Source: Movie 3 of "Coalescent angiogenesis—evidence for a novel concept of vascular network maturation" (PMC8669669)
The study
The authors use intravital microscopy of the chorioallantoic membrane (CAM), the breathing organ of the chick embryo, to follow how its blood vessel network changes. Embryos are grown out of the shell in dishes and imaged from Hamburger-Hamilton stage 36 (embryonic day 11).

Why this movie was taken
It is one of three representative movies of CAM vasculature, and appears to be a close-up. It is a single bright-field, transmitted-light view with no treatment or fluorescent marker mentioned; light absorption by haemoglobin in red blood cells gives the vessel contrast. The CAM contains arterial and venous vessels, a capillary mesh and tissue areas without blood flow, but no vessel is labelled here as arterial or venous. The image is a round field on black. No clock or scale bar is seen in the supplied frames; frame rate, duration and scale are not stated for this file.

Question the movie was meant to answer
What do the vessels and the movement of red blood cells look like in the living CAM at this magnification?

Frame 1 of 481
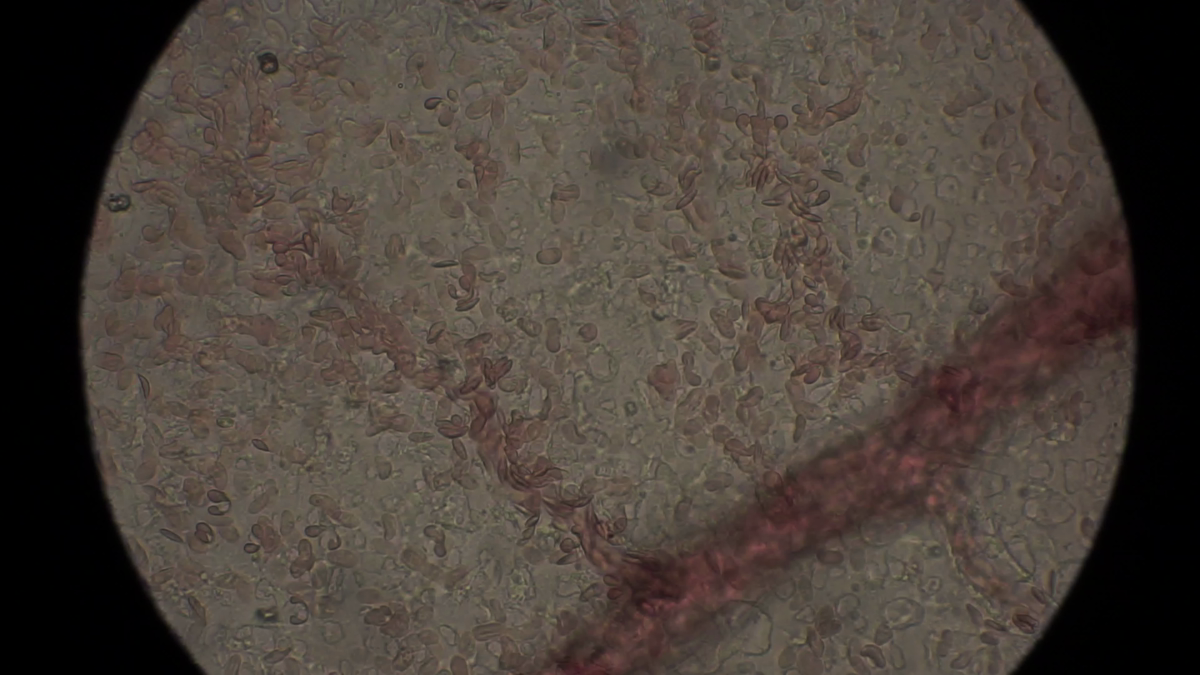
The chorioallantoic membrane is the chick embryo's lung: the heart pumps blood through allantoic arteries into a very dense, sheet-like capillary mesh, where haemoglobin exchanges carbon dioxide for oxygen from outside air, and veins return it to the embryo. Avian red cells are nucleated, flexible ovals, and their haemoglobin supplies the contrast here, so the cells trace the paths open to blood. The movie asks how those cells travel between mesh and larger vessels in undisturbed, living tissue.

In this frame the mesh is well filled. Single red cells lie scattered almost everywhere, some seen flat as ovals and others edge-on or bent, as expected of cells squeezing around the pale, cell-free tissue islands between capillaries. They gather into denser, aligned files in small branches, at least one of which runs into a wide trunk vessel. The trunk absorbs most strongly because many cells overlap through its depth; its cells merge into streaks, probably from faster flow, though focus depth could also blur them. Another small branch meets its opposite side.

The branches could be venules draining the mesh or arterioles feeding it. A still frame cannot separate these, nor prove flow; the direction of cell movement at the junctions should decide.

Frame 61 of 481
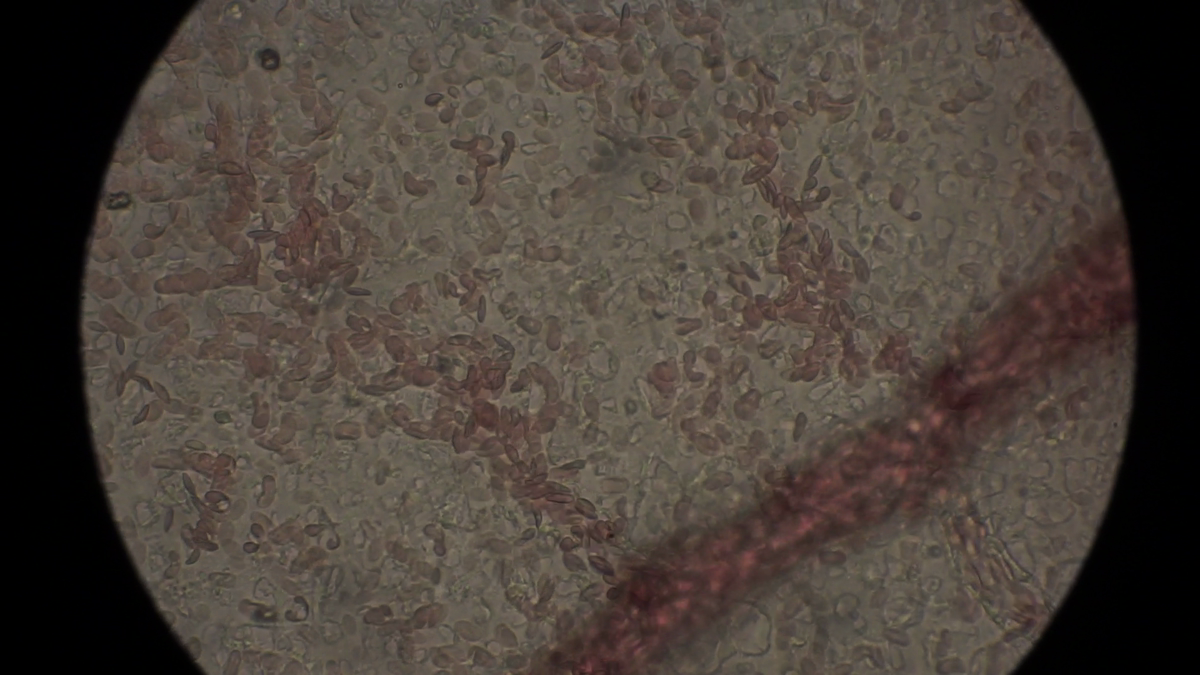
The trunk is supplying this mesh, which makes it an arteriole by direction of flow: its red cells run from the junction of the branch farther along toward the larger branch, and cells leave it into both of these and into the opposite branch. The branch farther along is therefore upstream. Flow pulses, with a slow phase of about half a cell length per frame returning every 17–18 frames and surges of a cell length or more between. That regularity suggests the heartbeat. Vessel courses and junctions stay put, so this is transport without visible remodelling.

Flow is uneven in the mesh. Beside the trunk, one dark oval cell and a small rounded cluster hold their places while nearby files change. They are probably lodged or outside the stream, although a fixed non-blood cell could look similar. A short connection to the trunk, between the two main junctions, carries a file of cells at some moments and almost none now.

Dense patches recur where the branches meet the trunk, probably where cells overlap in depth as they rise from the trunk toward the mesh.

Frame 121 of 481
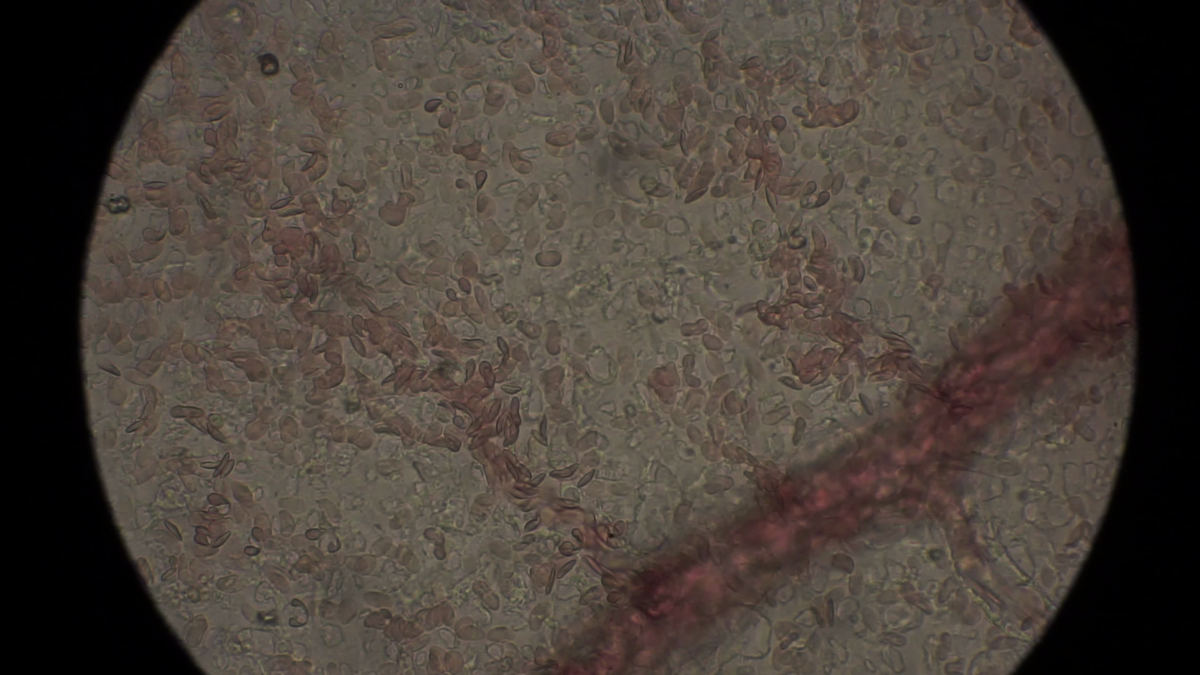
The arteriole keeps feeding the same junctions, but its small branches receive cells in uneven trains rather than as a steady stream. In the branch farther along, cells leave the trunk as a near-continuous file at some moments and leave a gap at the mouth at others. Now the file is joined to the trunk again, while a cell-poor stretch, probably plasma, interrupts it deeper in the branch. The short connection between the two main junctions again carries cells, with a dense patch in the trunk at its mouth. Such patches probably mark cells stacked in depth where they turn out of the trunk.

Cells near these mouths can look like thin streaks, suggesting faster movement than in the mesh, although edge-on orientation contributes. The dark oval cell and rounded cluster beside the trunk still hold their places. The opposite branch stays perfused; its pale moments are largely cells smeared by fast flow or spaced apart, and pass within a few frames. Vessel courses are unchanged.

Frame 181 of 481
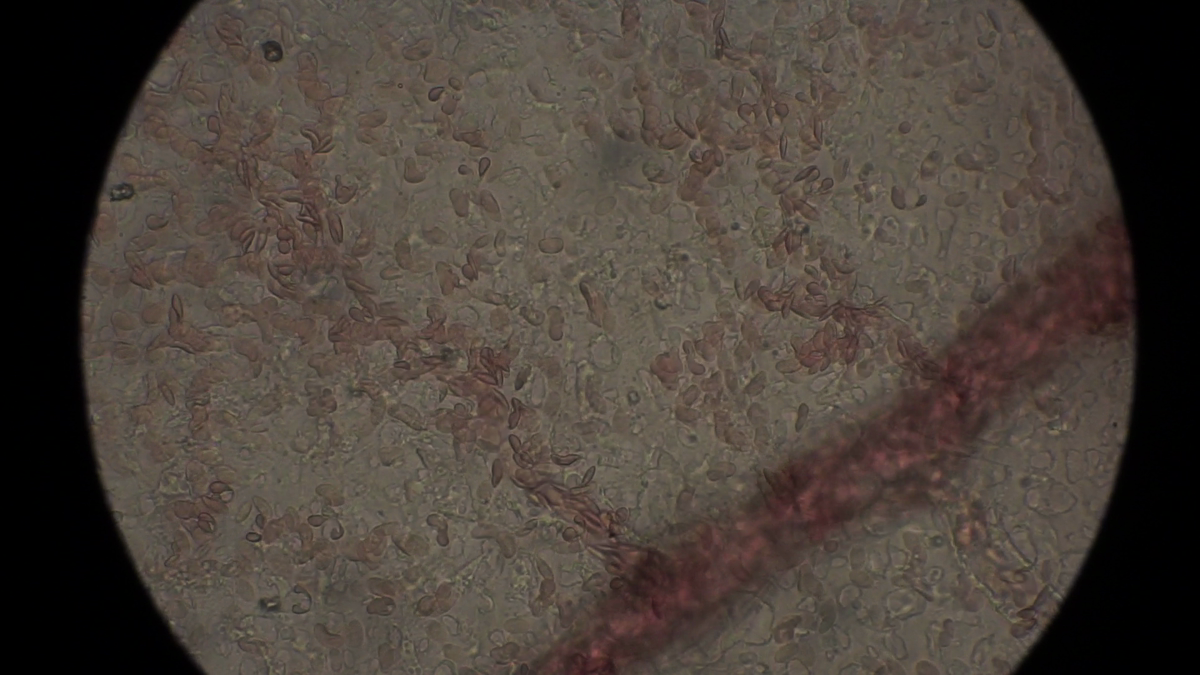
Delivery stays intermittent at the outlets of the arteriole. The larger main branch is supplied throughout, with cells lying parallel to its axis near the junction, as shear would align them, but the density of its file rises and falls. The branch farther along begins this interval connected by cells, shows a gap at its mouth partway through, and then refills. Cells leaving this mouth enter two mesh routes, one into a dense pocket beside the branch and the other along the adjoining path, and the balance of cells between them shifts.

The short connection loses its cells on the mesh side while a patch remains at the trunk. Since flow runs outward, those cells have moved on into the mesh and the next train has not yet followed.

The opposite branch carries cells in its outer part. The dark oval cell and rounded cluster remain, and vessel layout is unchanged.

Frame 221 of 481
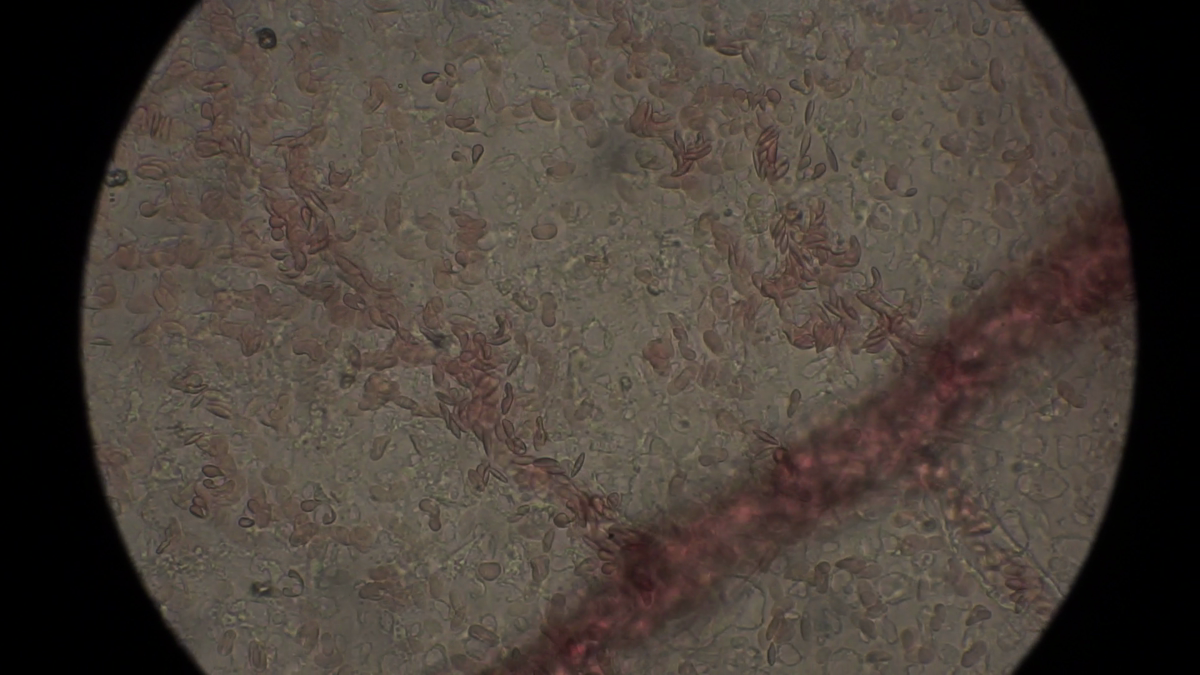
The branch farther along again receives cells in trains. Its file leaves the mouth, breaks there while a dense patch stays in the trunk, then reconnects and is joined to the trunk now. A patch that outlasts its file suggests that cells keep crowding at the take-off, probably stacked in depth, while few are released. The short connection empties and now shows only a few cells at its mouth.

The opposite branch now shows a close stack of cells lying crosswise between clearly outlined walls. The trunk is in its slow phase, so this branch's cells are probably seen singly because they too are moving slowly. The branch was perfused before, so the change is momentary rather than a reopening.

Within the interval the tissue shifts abruptly and the whole field, mesh included, softens for about ten frames. The smoother trunk texture then is mainly a loss of focus, probably from embryo movement, rather than evidence of a surge. Vessel courses remain unchanged.

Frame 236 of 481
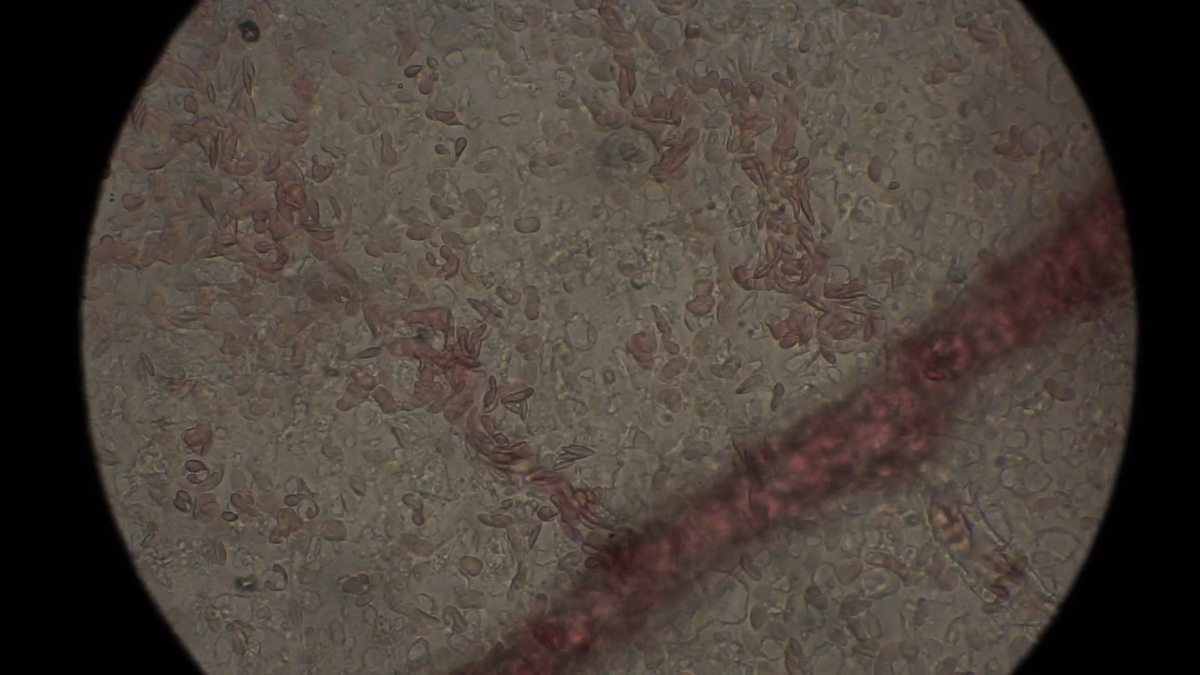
Blood flow in the arteriole is pulsatile, and one whole beat passes in this interval, from the slow phase just before frame 221 to the next at about 235. Midway, the cells in the trunk blur into smooth streaks and those in the opposite branch smear together, while neighbouring mesh cells stay sharp. This fits a brief acceleration, almost certainly one of the regular surges and probably the heartbeat. By the end, cells in both vessels are separable again, and the opposite branch shows clumps with clear plasma-like gaps.

The file in the branch farther along becomes stringy, then thins and breaks at its mouth while a dense patch remains in the trunk: released cells have moved into the mesh ahead of the next ones.

The stationary oval cell beside the trunk gains a neighbour. A cell coming from the short connection stops next to it around frame 228–230 and stays there, while the oval cell does not move. Red cells can therefore park in an open, sluggish segment. Vessel courses have not changed.

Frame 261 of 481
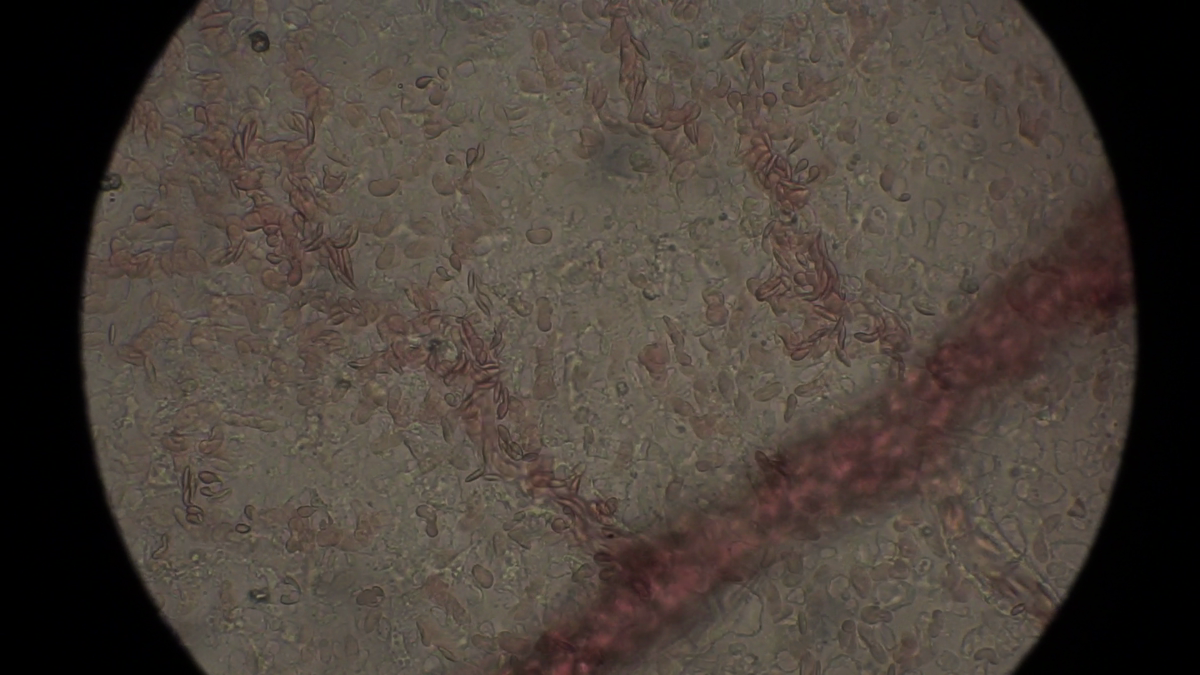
The arteriole's outflow can now be followed cell by cell. Early on, red cells in the trunk again merge into long streaks and those in the opposite branch smear while mesh cells stay sharp, the next regular surge. From about frame 243 a train emerges from the trunk at the short connection: two slender cells lead into the mesh, further cells spread behind them, and by about 250 the leaders lie several cell lengths away and are slowing. Flow here is from trunk to mesh, so the short connection feeds the bed.

The tissue also shifts as a unit. Its movements lack the regular rhythm of the flow, so an embryo or membrane movement is likelier than the heartbeat. The branch farther along reconnects, breaks, refills with thin streaked cells, then narrows at its mouth. The opposite branch goes from clumps to cells stretched along its axis, as faster flow would produce.

The oval cell and its parked neighbour hold their places while other cells slide past. Vessel layout is unchanged.

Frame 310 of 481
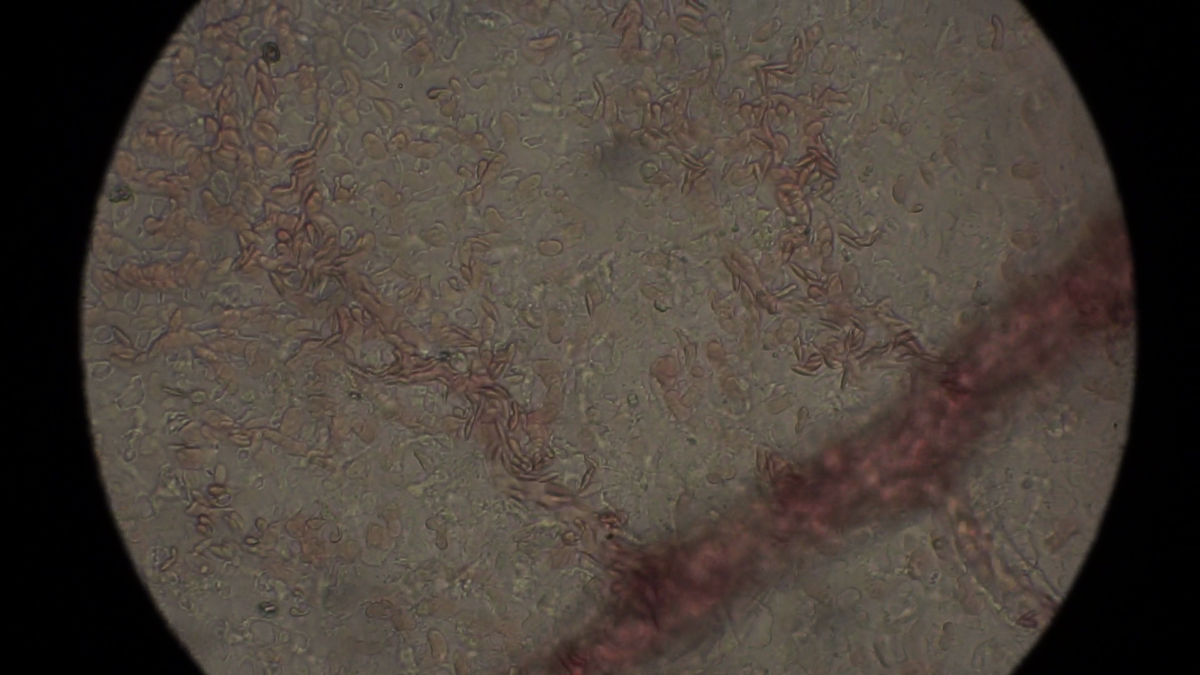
The arteriole keeps delivering cells in trains, and the larger main branch shows this clearly. Its outer reach begins with a cell-poor stretch and ends with a continuous, aligned file, while the segment nearest the trunk has thinned: one train has travelled into the mesh and the next is still sparse.

In the short connection, cells gather at the mouth and trail into the mesh side; the path then largely empties before another cluster appears beside a dense patch in the trunk. The branch farther along gaps at its mouth, then refills with slender cells that fan out from the junction, and a parallel file occupies the adjoining mesh path. The body of this branch carries fewer cells than before, although focus could contribute.

The opposite branch stays perfused between clear walls. The rounded cluster, the oval cell and the cell parked beside it all persist, marking locally sluggish flow. More mesh cells appear sharply outlined, although focus may contribute, so I would not infer capillary recruitment. Vessel layout is unchanged.

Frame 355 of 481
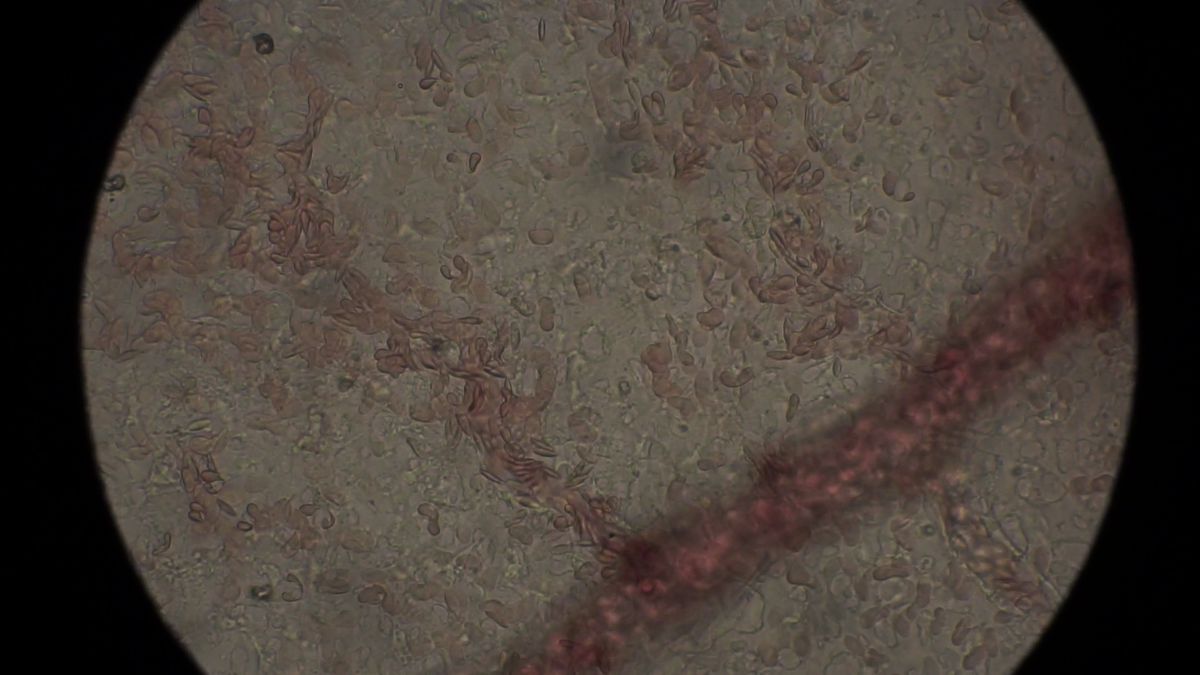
The two main branches fill out of step. The larger branch, thin next to the trunk at the start, refills over successive frames until a packed, aligned file runs outward from the junction. The branch farther along is densest at its mouth early on, beside a dark patch in the trunk; its body fills a little later, and by the end only sparse cells remain at the mouth. That order, mouth before body, is what outward supply predicts. The branches fluctuate separately, probably because red cells are shared unevenly where each leaves the trunk.

At the short connection, the patch in the trunk fades and returns with little visible file on its mesh side.

Mesh cells alternate between thin outlines and flatter, filled ovals across the whole field, so the sharper outlines noted earlier were probably focus. The oval cell beside the trunk and the rounded cluster stay still. The oval's parked neighbour leaves at about frames 335–338, showing that its segment was open, while a curved cell has settled around a nearby tissue island by about 343. Vessel layout is unchanged.

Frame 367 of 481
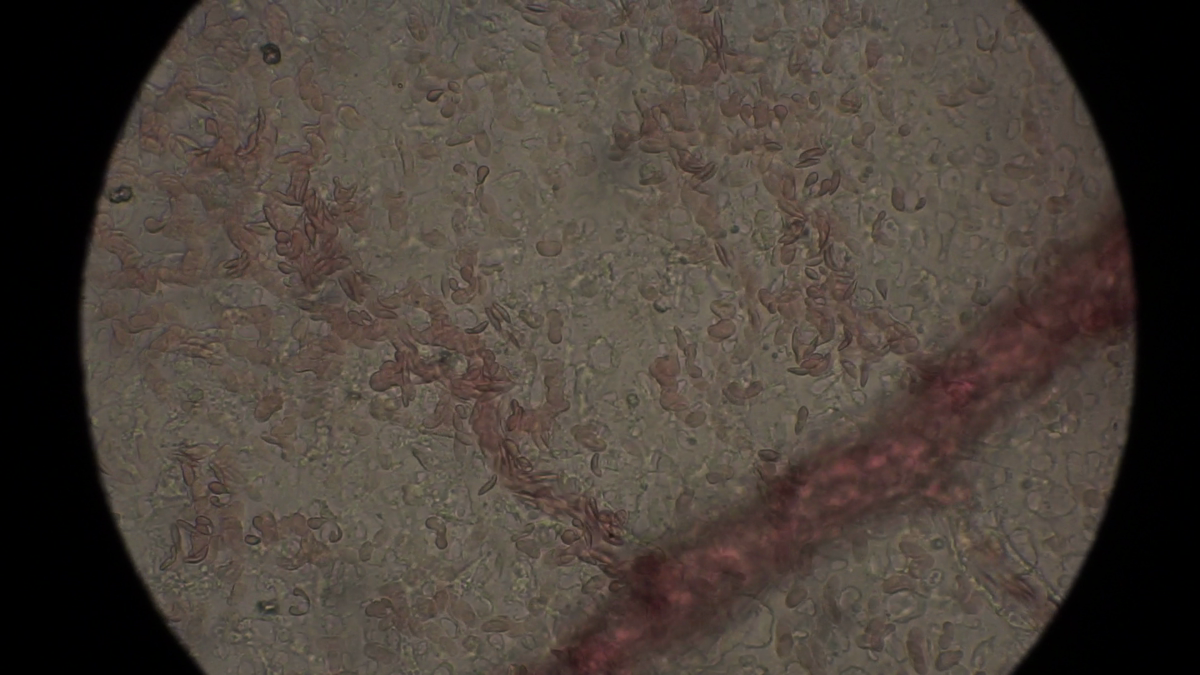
The arteriole releases cells into its small branches in separate bursts, with no change in vessel layout. In the branch farther along, slender red cells string out from the trunk beside a dense patch, and one can be followed off the mouth for about three frames before it slows in the mesh. Others then bunch just outside the mouth, and now a near-gap separates them from cells still overlapping in the trunk. A file again marks an adjoining mesh path, supporting two routes fed by this mouth. The larger branch stays well supplied throughout.

At the short connection, a tuft of edge-on cells thins, reforms, and ends as one dark oval cell at the mouth.

The opposite branch goes from distinct cells between clear walls to faint streaks, with a tongue of cells now where it leaves the trunk. The trunk passes from its slow phase, near 358, toward a surge, and nearby mesh cells stay fairly sharp, so faster flow probably explains most of this. The stationary oval cell, the rounded cluster and the curved cell near them move only with the drifting tissue.

